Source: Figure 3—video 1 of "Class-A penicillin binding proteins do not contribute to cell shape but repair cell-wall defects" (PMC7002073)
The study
The authors change the levels of the cell-wall-building enzymes PBP1a and PBP1b in E. coli, or disturb cell-wall synthesis, and measure cell shape, growth, wall mechanics and enzyme motion to test what these enzymes do.

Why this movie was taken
It shows the basic drug treatment used in the study. Wild-type MG1655 cells are placed on an agarose pad containing D-cycloserine (1 mM according to the matching figure panel), which blocks production of peptidoglycan precursors by inhibiting L-alanine-to-D-alanine conversion and D-alanine-D-alanine ligation. The caption says LB medium, but the figure legend says minimal medium for this panel, so the medium is uncertain. Single field, no fluorescent marker; the grey-scale images look like phase contrast, with cells dark at the start. The printed clock counts from transfer to the drug pad and runs from 10 to 70 min; the frame interval is not stated. Scale bar 5 µm.

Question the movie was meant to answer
How do the length, shape and appearance of individual cells change over time on D-cycloserine, if at all, and when?

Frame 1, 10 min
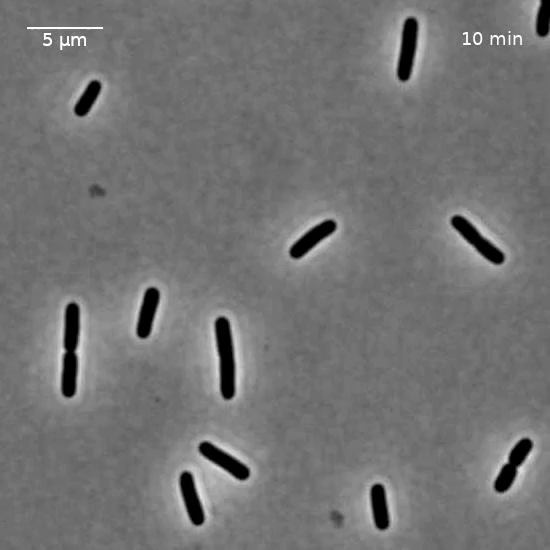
These E. coli are rods held in shape by one giant molecule, the peptidoglycan sacculus: glycan strands cross-linked by short peptides, lying between the inner and outer membranes and resisting turgor. To elongate, a cell must cut this mesh and insert new material. The Rod complex (MreB with RodA–PBP2) and the class-A enzymes PBP1a and PBP1b polymerise and cross-link lipid II, while hydrolases open existing bonds. D-cycloserine acts upstream in the cytoplasm, blocking alanine racemase and D-Ala–D-Ala ligase, so the lipid II supply should run down while the enzymes themselves are untouched. The experiment asks how long a cell can keep growing and keep its wall intact once its building material is cut off.

Ten minutes after transfer, the cells still look healthy. They are smooth-sided rods about 1 µm wide and roughly 2.5–5.5 µm long, with rounded poles and no bulges, and their uniformly dark phase contrast shows that they retain dense cytoplasm behind intact envelopes. The spread of lengths, and the deep midcell constrictions in two cells or just-separated pairs, fit a population that was growing and dividing. Probably residual precursors still feed the wall, but a single frame cannot show whether growth continues.

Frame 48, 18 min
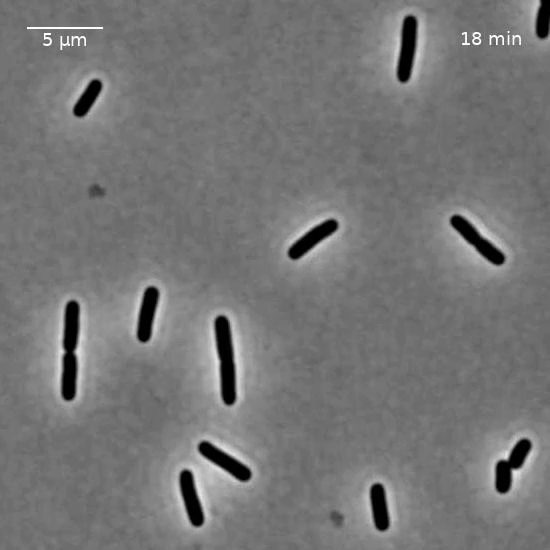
The cells are still enlarging their walls 8 min later, so precursor starvation has not yet stopped elongation. Most rods have lengthened by roughly 3–9%, the longest from about 5.5 to 5.9 µm, while width stays constant and the poles stay smooth. Rod-shaped growth at constant width probably means that leftover lipid II still feeds the Rod complex and class-A enzymes, although hydrolases cutting bonds without matching insertion could also let a sacculus stretch somewhat. The pace, about 1% per minute in the fastest cells, is far below E. coli's usual doubling in LB (about 20 min) and fits minimal medium better, or growth already slowed by the drug.

Division also proceeds. One deeply constricted pair stays straight until 12 min, then one sister swings by about 25° in small steps up to 16 min. Amidases splitting the last shared septal wall would free the sisters in this way, and the spread over several minutes suggests that a remaining link or growth against each other turns them, not a single snap. The waist of another cell narrows from about 0.74 to 0.67 µm by 16 min, suggesting that septal synthesis continues too. No cell bulges or loses its dark, dense cytoplasm, so the envelopes still hold turgor.

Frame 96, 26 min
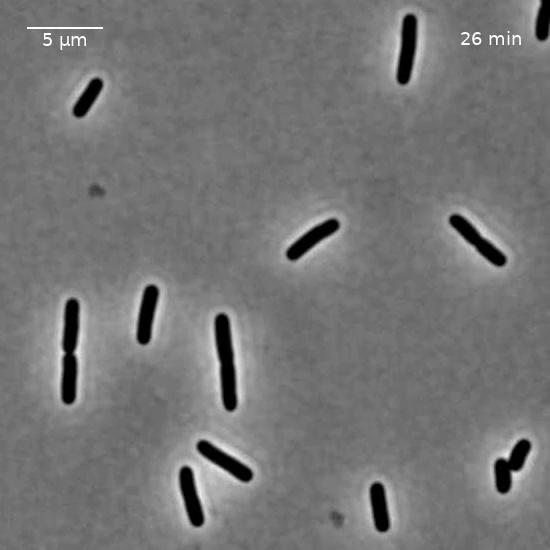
The cells keep elongating at about the same pace, so by 26 min precursor starvation has neither stopped surface growth nor broken a wall. Most rods gain another 5–7% in length in small, steady steps, and the longest goes from about 5.9 to 6.4 µm, all without visible widening. Its total gain since 10 min is now near 17%, which makes a one-off stretch of the sacculus less likely than continued cutting and insertion. Probably lipid II and D-Ala–D-Ala made before the block still supply the synthases. Recycling would help little: it mainly re-attaches a tripeptide that lacks D-Ala–D-Ala [PMC3060825], the very part the drug withholds. Phase contrast cannot show, however, whether the wall is already growing thinner or less cross-linked.

Division advances less clearly. The deeply pinched pair lengthens but stays aligned end to end, and the other constricted cell narrows its waist no further, as if septal synthesis has paused there. A slight midcell notch in the longest cell may be an early septum. The cytoplasm stays uniformly dark and no cell bulges, so the envelopes still hold.

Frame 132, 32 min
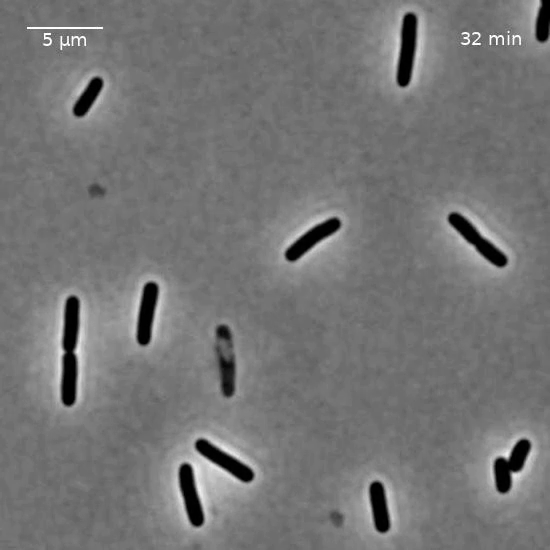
The first cell has lysed: its wall failed and released turgor. The longest rod, which had grown at every step to 6.4 µm at 26 min, slips back to about 6.3 µm at 27 min while still dark, probably the first loss of turgor. By 28 min it had shrunk to about 5.5 µm, with blurred edges and faint material beside its midcell. By 29 min it was a patchy ghost of about 5 µm, emptied just beside midcell but with darker remnants toward both poles, and it then changed little. The darkness vanished because dense cytoplasm leaked out, while length fell because turgor no longer stretched the envelope. A remaining rod outline suggests a local breach rather than dissolution of the whole sacculus.

Probably hydrolases kept cutting while scarce lipid II left gaps unfilled. The faint material lies near the earlier midcell notch, hinting at failure at a division site. Septal synthesis inhibition with aztreonam is thought to lyse E. coli there [PMC9111525], although lysis after mecillinam is not confined to it. No bulge is visible beforehand, though a brief one could fall between images a minute apart.

Most survivors lengthen another 4–6% at constant width, so steady elongation does not guarantee a sound wall. The shortest rod alone stops, peaking near 3.1 µm at 31 min.

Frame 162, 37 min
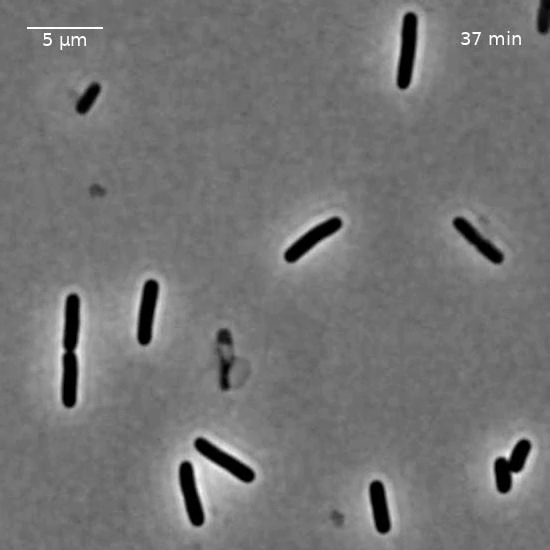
Wall failure is now spreading through the population, and two cells show how it happens. The shortest rod is already shrinking at 33 min, when a dark bleb sits on its flank, nearer one pole than midcell. By 34 min the bleb has faded, and the cell falls from about 3.1 to 2.4 µm by 37 min. At 35 min a round bleb about 1 µm across protrudes from the waist of the constricted cell. A minute later it has collapsed to faint debris, and the cell is shorter and thinner. Turgor probably pushed membrane and cytoplasm through a local hole, and the bleb then burst. Both rods still look dark, so much of their contents probably remains inside. Intact cells are imaged at full black, however, so a modest loss would not show, and the weaker phase halo around both suggests that some has already gone. The cell cut off by the field edge also retracts from 34 min and pales.

Failure at the waist strengthens the weak-septum idea, although the shortest cell had no visible constriction. The earlier ghost gains a pale vesicle by 35 min, probably released membrane. Most intact rods still lengthen by about 3–5%, with no widening to warn of failure.

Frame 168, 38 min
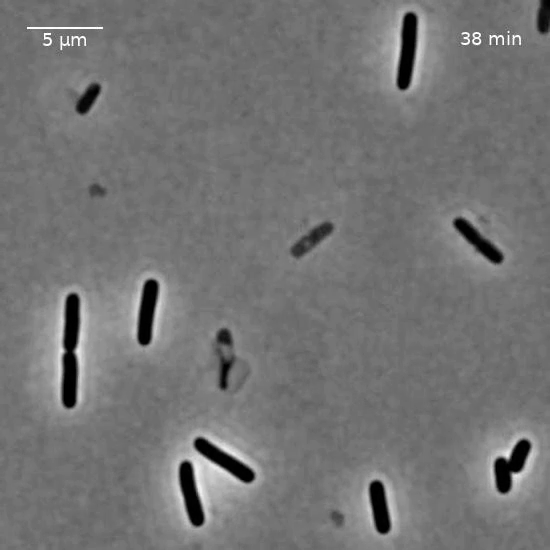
Another cell lyses, this time abruptly, losing turgor and much of its cytoplasm within the minute between two images. The slightly curved rod between the first ghost and the cell that burst at its waist is dark, full-length and still lengthening at 37 min. At 38 min it is a pale, mottled, nearly straight ghost, shortened by more than a quarter, from roughly 4.5 to 3.2 µm. The shortest cell has shrunk by a similar fraction but is only beginning to pale. Shortening therefore probably reports the elastic wall relaxing as turgor drops, while paling reports how much content escapes.

This cell shows no constriction or bleb beforehand, so a visible division site is not required for failure, although a brief bleb could have been missed. A trace of debris now lies beside its flank. Its surviving rod outline again points to a local hole in a mostly intact sacculus. The mottling is probably leftover protein and nucleoid material. The other intact rods do not visibly change, so failure remains cell by cell, as if each wall reaches its limit at its own time.

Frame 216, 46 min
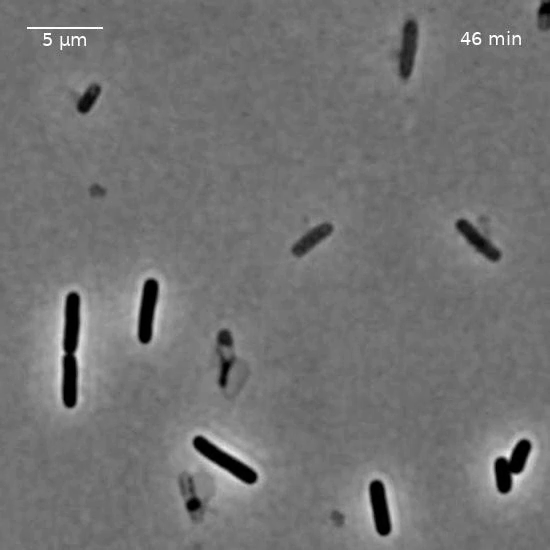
Two more walls fail outright and two other cells begin to lose turgor while still dark, so turgor loss and emptying run at different speeds. The isolated rod nearest the cell at the field edge is intact at 39 min but shortened at 40 min while still dark. A vesicle swells from its flank at 42 min and has collapsed by 43 min, and the cell fades to a pale rod of about 3.8 µm, down from 5.1. Probably a small breach released turgor first, then cytoplasm seeped out. The curved rod near the other long survivor instead goes from dark at 43 min to a nearly empty husk by 44 min, with a pale membrane sac alongside and one dense clump inside, perhaps condensed cytoplasm or nucleoid.

The aligned pair splits in fate. The half nearer the husk drops from about 3.8 to 3.5 µm between 42 and 44 min, while its partner elongates by about 6%. Since one stays turgid while the other relaxes, they probably no longer share cytoplasm, so septation was complete. The rod beside them also turns, growing to 4.4 µm at 42 min and then slipping to 4.2, probably a slow leak.

The cell that burst at its waist gradually pales without shrinking much further, so its retained contents were leaking, not securely sealed in. The long rod beside the first ghost and the lone rod between the husk and the angled pair still lengthen by 4–6%, so elongation has not stopped everywhere.

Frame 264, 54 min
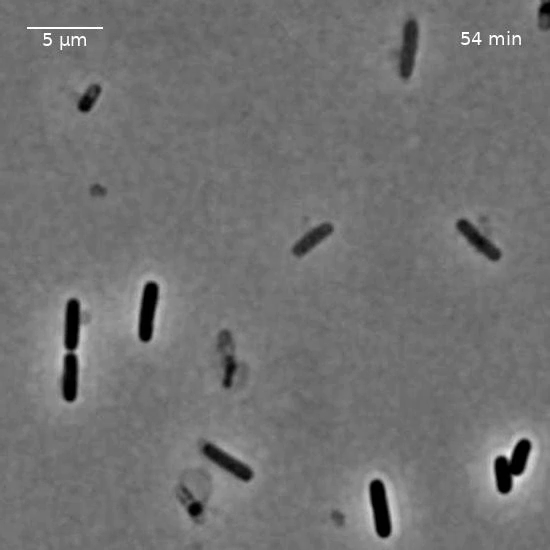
Wall failure now reaches cells that stay dark, so loss of turgor is separating more clearly from loss of contents. The long rod beside the first ghost retracts abruptly between 46 and 47 min, from about 4.9 to 4.1 µm, then pales over several minutes. Its cytoplasm probably seeps through a small breach, perhaps at the pole where faint material appears from about 52 min.

The aligned pair's halves fail separately. The half nearer the husk, already shortened, shrinks again from about 3.5 to 3.2 µm by 50 min, with a faint swelling along its flank from 48 min. Its partner keeps elongating to 51 min, then loses nearly a fifth of its length by 54 min. A small bleb emerges on that partner's flank at 53 min and enlarges by 54 min, away from the constriction, so the septum is not the only weak point. The bleb follows the first shortening, as if a hole opened before membrane visibly herniated through it. The rod beside the pair shrinks gradually by about 8% without a bleb, suggesting partial turgor loss through a small leak.

Released membrane is still remodelling: the first ghost's vesicle swells to 49 min, collapses at 50 min and is replaced by a smaller one, probably a rupture and partial resealing. The husk keeps its sac. Only the lone rod between the husk and the angled pair, and the angled pair itself, keep elongating, by about 5%.

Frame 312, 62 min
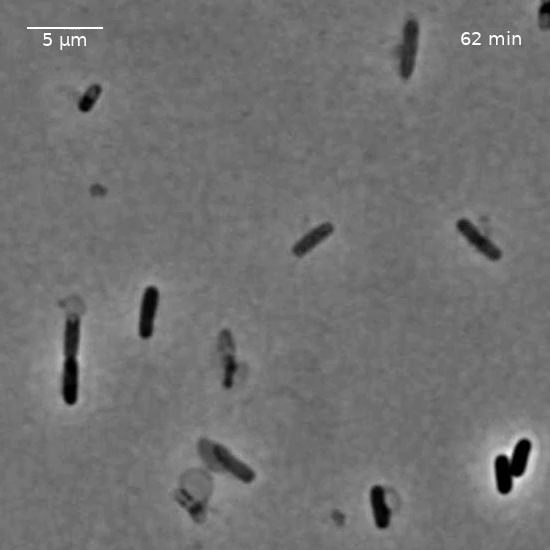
Wall failure has now reached nearly every cell, leaving only the angled pair dark and still lengthening, by just a few percent. The lone rod between the husk and that pair, growing until 54 min, retracts abruptly at 55 min, from about 3.8 to 3.2 µm. Its dense cytoplasm stands back from both poles for a minute or two before refilling them, probably because membrane recoils from the wall when pressure drops. A pale vesicle forms on its flank by 56 min. The rod stays dark for several more minutes, so turgor escaped faster than its contents.

In the aligned pair, the half with the flank bleb pales at 55 min as the bleb spreads and thins. By 56 min the bleb is gone, a membrane sac caps the outer pole and the cell has slid against its partner; the sac is probably membrane shed through a breach there. From about 60 min that end empties first, and clearing moves inward. The partner, which failed earlier, remains mostly dark with a slightly paler middle. The rod beside them shrinks gradually by about 14% and pales slightly without a visible bleb, consistent with slow leakage through a small hole.

The rod beside the first ghost supports a polar breach: a grey sac expands from that pole along its flank by 58 min as the rod fades, probably membrane filled with escaping cytoplasm. The husk's dense clump disperses from 60 min.

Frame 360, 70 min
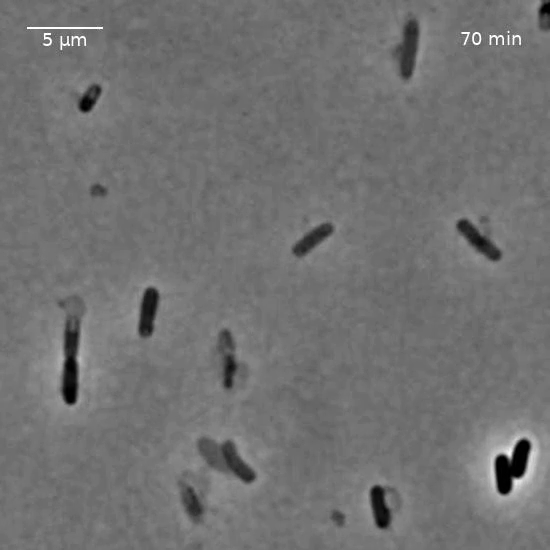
Killing has nearly run its course, and the system is mostly dead envelopes emptying and relaxing. No new cell bursts. The angled pair, daughters of the early division, stay dark and smooth and still lengthen, but by only about 2% in 8 min, roughly half their recent pace. Growth has probably slowed for want of precursor, and slower wall cutting may help spare them, though chance cannot be excluded with two cells.

The rod beside the aligned pair keeps paling and shortens slightly, and a small irregularity appears near one pole by 68–70 min, a possible site of its slow leak. In the half of the pair with the polar sac, cytoplasm keeps clearing inward from the breached pole. The sac itself does not visibly darken, so the escaping contents probably pass out into the pad instead of collecting there. The rod beside the first ghost, with its own polar sac, bends abruptly between 64 and 66 min, its end swinging off the sac. A sacculus without turgor is compliant, so membrane tension could probably bend it. The husk's sac loses contrast at about 63 min, soon after its clump dispersed, probably by rupture or leakage.

Overall, the rods grew at normal width until sudden local failures began at about 27–28 min.

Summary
E. coli holds its rod shape and resists turgor with a peptidoglycan mesh, which grows as hydrolases cut it and synthases insert lipid II. D-cycloserine blocks D-Ala–D-Ala production, so the supply of lipid II should run down while cutting can continue.

From 10 to about 26 min, the cells elongated at roughly constant width with smooth poles and dense cytoplasm. The longest rod grew from 5.5 to 6.4 µm, and one constricted pair pivoted apart stepwise between 12 and 16 min.

The longest rod began to retract at 27 min and lysed at 28–29 min; the others failed at scattered times until 55 min. The two halves of the aligned pair failed about nine minutes apart, at 43 and 52 min. Blebs or vesicles appeared at the waist, flank or pole of several cells. As turgor fell, most cells shortened by about a fifth to a third, some within a minute and others slowly. Emptying followed its own course, within a minute or over tens of minutes, usually leaving rod-shaped envelopes. By 70 min, only the angled pair remained dark and unshrunken. Probably, cutting without adequate repair opened local holes, but neither process was seen directly.

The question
Individual cells first lengthen at near-normal width, then shorten, often bleb, and pale. Most shorten abruptly; the rod beside the aligned pair instead shrinks gradually from 43 min. The 10 and 26 min frames show the growth phase. Failure begins at 27–28 min, and by 38 min ghosts, a shrunken dark rod and growing rods coexist. By 54 min most cells have failed, while the lone rod between the husk and the angled pair, up by more than a quarter in length since 10 min, is still intact. At 70 min only the angled pair is spared.

The movie answers clearly for what happens and when in this field, to within its one image per minute. It answers only partly for what the drug causes, because there is no untreated control, few cells are present, and the first 10 min are missing. Small width changes would escape this resolution, and partial loss of contents is hidden while cells are imaged at full black.

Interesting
1. Failed rods shorten greatly: the curved rod lost more than a quarter within a minute at 38 min, and the lone rod nearly as much after 54 min. In another study, walls of growing E. coli were stretched about 10% relative to plasmolysed cells and contracted further on detergent lysis [PMC8418109], so starvation may have softened the wall, or failure may also have released outer-membrane tension. The retraction is clear, the softening a guess. Measure length after osmotic shock and after lysis at successive drug times, against untreated cells.

2. The angled pair, born early in the movie, outlasted every other cell and still grew by about 5% between 54 and 70 min, more slowly toward the end. Slow growth or recent division may protect, but this is weak evidence from two sisters, and the shortest rod failed early. Track lineages in many cells and relate survival to growth rate and age.

3. The shortest rod is pale in one half and dark in the other, a boundary that emerges from about 42 min and lasts to 70 min; the cell at the field edge shows a sharper one from about 43 min. Membrane may have resealed around retained cytoplasm, or the contents may have gelled. The boundary is visible, its cause uncertain. Combine membrane dye with cytoplasmic GFP and photobleaching.

